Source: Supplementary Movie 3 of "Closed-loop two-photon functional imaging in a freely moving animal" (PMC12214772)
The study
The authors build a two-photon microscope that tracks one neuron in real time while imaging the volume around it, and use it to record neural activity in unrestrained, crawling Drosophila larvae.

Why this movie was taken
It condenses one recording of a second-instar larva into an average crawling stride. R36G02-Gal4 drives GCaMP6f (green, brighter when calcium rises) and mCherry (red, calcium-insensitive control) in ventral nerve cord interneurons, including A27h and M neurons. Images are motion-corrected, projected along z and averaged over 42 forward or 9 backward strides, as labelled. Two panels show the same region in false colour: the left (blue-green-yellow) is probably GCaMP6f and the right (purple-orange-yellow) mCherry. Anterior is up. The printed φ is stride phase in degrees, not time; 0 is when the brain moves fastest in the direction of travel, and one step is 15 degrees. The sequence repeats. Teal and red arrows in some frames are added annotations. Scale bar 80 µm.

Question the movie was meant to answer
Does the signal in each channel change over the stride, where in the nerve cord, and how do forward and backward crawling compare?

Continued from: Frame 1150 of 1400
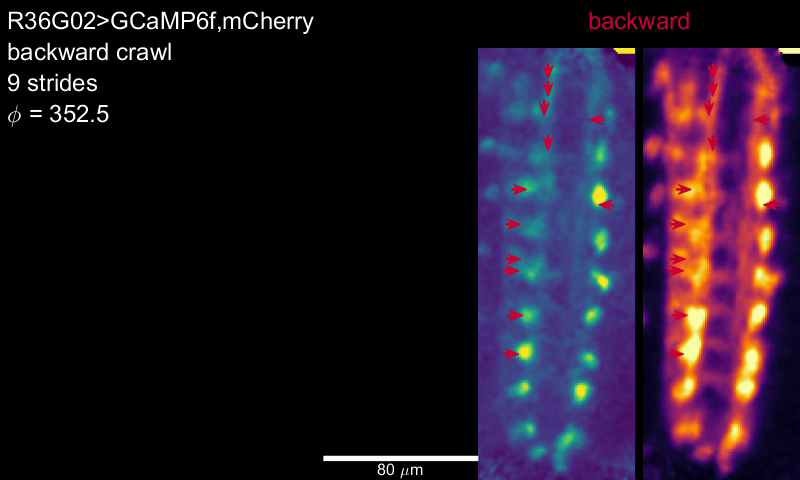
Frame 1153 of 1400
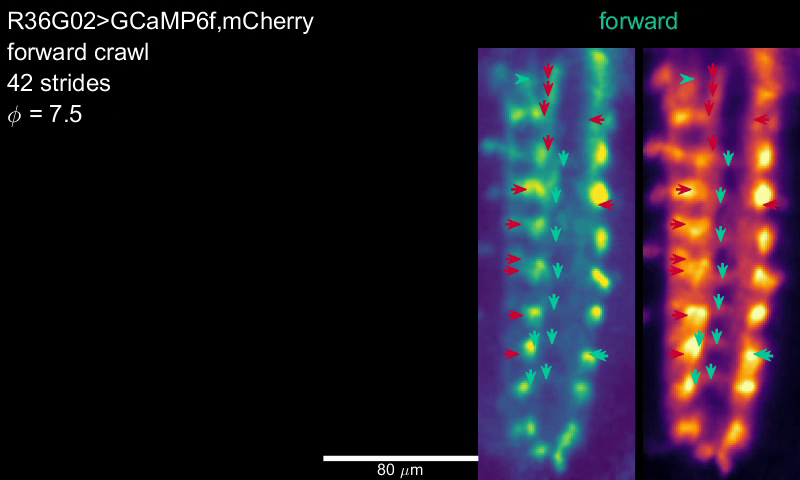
The R36G02 neurons are shown near peak forward brain speed again, in a return to the 42-stride average rather than a reversal by the larva. GCaMP6f is higher in the anterior-middle clusters and the diffuse neuropil between the rows, yet lower in one tail-ward cluster whose mCherry stays strong. A uniform brightness offset cannot explain both, so calcium left at the end each wave reached last remains the better reading.

With both mark sets shown, the preferences divide mainly within segments rather than between head and tail. Teal-marked crossings lie beside red-marked lateral clusters through the middle cord, suggesting that one segment holds separate neurites, and probably separate cells, for the two directions. Near the tail, one cluster carries a teal mark on its inner edge and a red mark on its outer edge. That fits a forward-biased medial cell lying beside a backward-biased lateral one, perhaps A27h and M neurons, though a z projection cannot separate them fully. Both sets are between waves now, so this phase cannot test the bias itself.

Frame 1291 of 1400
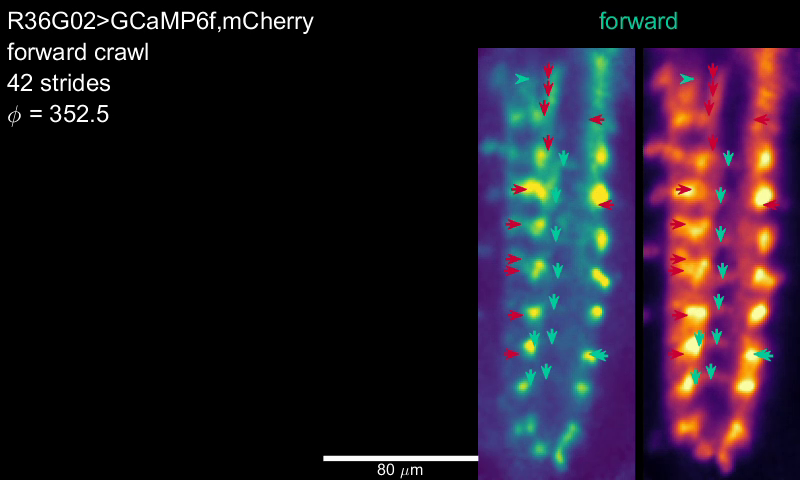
The forward wave engages both sets of marked sites within a segment nearly together, in a replay of the same 42-stride average. GCaMP6f rises at the rearmost teal-marked crossing by φ = 112.5°, along the posterior crossings by 172.5°, and at mid-cord near 232.5°, where the crossings and the red-marked lateral clusters beside them brighten on both sides. By 292.5° those mid-cord crossings have largely faded while the lateral clusters still glow, and activity sits in the anterior-middle segments. mCherry dims and blurs slightly there without following this order.

The mid-cord crossings and the inner parts of the clusters rise and fall over similar spans, roughly 105–120° at half-height, so the clusters' lasting glow is probably a higher baseline rather than a longer response. Segments follow each other by about 28–32° of stride. The cord does not fully rest between waves: foremost sites peak between 7.5° and 37.5°, while tail-end sites are already brightening and the rearmost crossing reaches half its rise by 82.5°. One wave thus hands over to the next, though slow calcium decay stretches the overlap.

The longitudinal process peaks at 232.5°, well before the anterior-middle cluster peaks at 352.5°. It could prepare anterior circuits for the wave, but timing alone cannot show that.

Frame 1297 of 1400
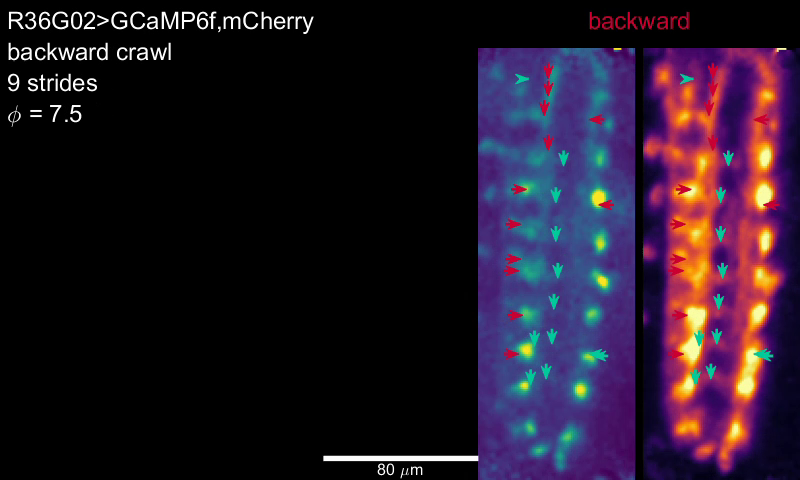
The R36G02 neurons are back between backward waves, with little anterior calcium, but this is a return to the nine-stride average rather than a reversal by the larva. With both mark sets shown, the loss is uneven within segments. In the anterior and middle cord on the side with most red marks, the compact inner part of each cluster falls to about half its GCaMP6f, while the patch nearer the red-marked outer edge changes much less, and mCherry stays bright across both parts. The inner cells therefore probably held the forward wave's residual calcium, and a cluster may combine cells with different direction preferences. Small registration differences could exaggerate that offset.

The opposite row dims less. Its brightest red-marked cluster remains at the top of the display range, which could hide part of a calcium drop, so its apparent steadiness is weak evidence for a left–right difference. The crossings are quiet and cannot test direction preference at this phase.

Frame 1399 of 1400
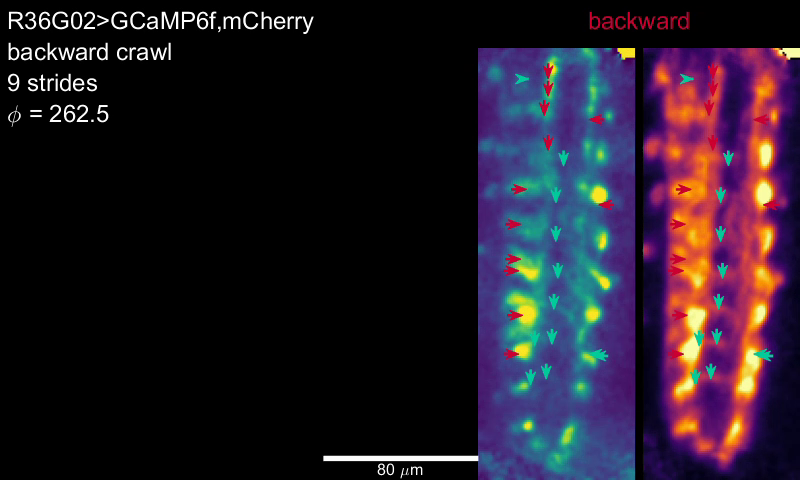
The backward wave advances head to tail through both rows of R36G02 clusters, in a final replay of the nine-stride average that stops at φ = 262.5°, before the wave ends. GCaMP6f begins rising in the anterior-middle red-marked cluster by 52.5°, is strong by 127.5°, extends one segment back by 172.5°, reaches mid-cord by 217.5° and is strongest in the next cluster back by 262.5°, with anterior ones quiet. Over the stride as replayed before, both rows step back by about 35° per segment, only slightly more than the 28–32° of the forward wave. mCherry does not travel.

In the row with most red marks, the strongest mid-cord change lies in the outer part of each cluster, with a smaller rise in the inner part that may be real or light spread from its neighbour. The division is therefore one of degree: outer cells favour backward crawling, inner cells respond in both directions.

The anterior longitudinal process retreats to its anterior tip by 262.5°. Posterior teal-marked crossings stay dim beside glowing clusters. Overall, calcium waves follow crawling direction: crossings strongly favour forward, consistent with A27h, and the outer cells favour backward, consistent with M neurons, although cell identity remains inferred.

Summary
R36G02 interneurons form a repeated, segment-by-segment network in the larval nerve cord, and calcium passes along it in the direction of crawling. In the 42-stride forward average (frames 1–144, then replayed), GCaMP6f rises in posterior midline crossings by φ = 112.5–127.5°, reaches mid-cord near 232.5° and anterior-middle clusters by 352.5°, then peaks at the foremost sites near 7.5–37.5° of the next stride, when tail-end sites are already brightening. In the nine-stride backward average (first shown in frames 145–288), activity begins in an anterior-middle cluster by 52.5–67.5°, reaches mid-cord near 217.5–232.5° and posterior clusters by 292.5–307.5°, then fades. The active parts differ: forward strides engage the crossings and the inner parts of the lateral clusters, backward strides mainly their outer parts. Near 7.5°, calcium left by each wave probably lingers at the end it reached last. An anterior longitudinal process flares separately in both directions. A27h drives motor neurons during forward crawling and sends its axon toward the midline (PMC4829418), so it could supply the crossings, and M neurons the outer cells. Cell identity is not resolved here.

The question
The movie answers this well for one larva. GCaMP6f changes over the stride, travelling tail to head in forward crawling (frames 1–142, 289–427, 1153–1291) and head to tail in backward crawling (145–286, 721–862, 1297–1399). At the crossings it swings by about its own mean over a forward stride, while mCherry there varies by about 5–11%. In the backward average mCherry is less steady, varying by up to about a third at some outer sites, partly near 127.5–157.5°, but it does not travel. In earlier tracking of single A27h cells, a GFP control fluctuated by about 20% without a posterior-to-anterior progression (PMC10303936). Crossings respond about two to five times more in forward strides (compare frames 427 and 574); outer cluster edges respond about one-sixth to two-thirds as much in forward as in backward strides. These ratios come from display brightness. Some sites reach the top of that range, no error bars are shown, and nine backward strides from one larva are few.

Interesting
1. The anterior longitudinal process peaks near 232.5° in forward strides, well before the anterior-middle cluster, but near 142.5° in backward strides, together with that cluster's surge. It may carry descending commands or a copy of motor activity. The flare is fairly certain, although its mCherry also rises somewhat; its role is speculative. Single-cell labelling and silencing while recording the waves would test this.

2. Within one segment, activity divides from the midline outward: crossings favour forward strides, inner cluster parts respond in both directions, and outer parts favour backward strides. Separate medial and lateral cells are the simplest explanation, but a z projection blurs neighbours together. I am confident of the pattern, less of its cause. Imaging A27h and M neurons with separate split-GAL4 lines would decide.

3. Backward waves spend about 35° of stride per segment against 28–32° forward. If real, this small difference could mean different coupling between segments. Confidence is low, given 15° phase steps, slow calcium decay and few strides. Stride-by-stride onset times from more larvae, with a faster indicator, would test it.

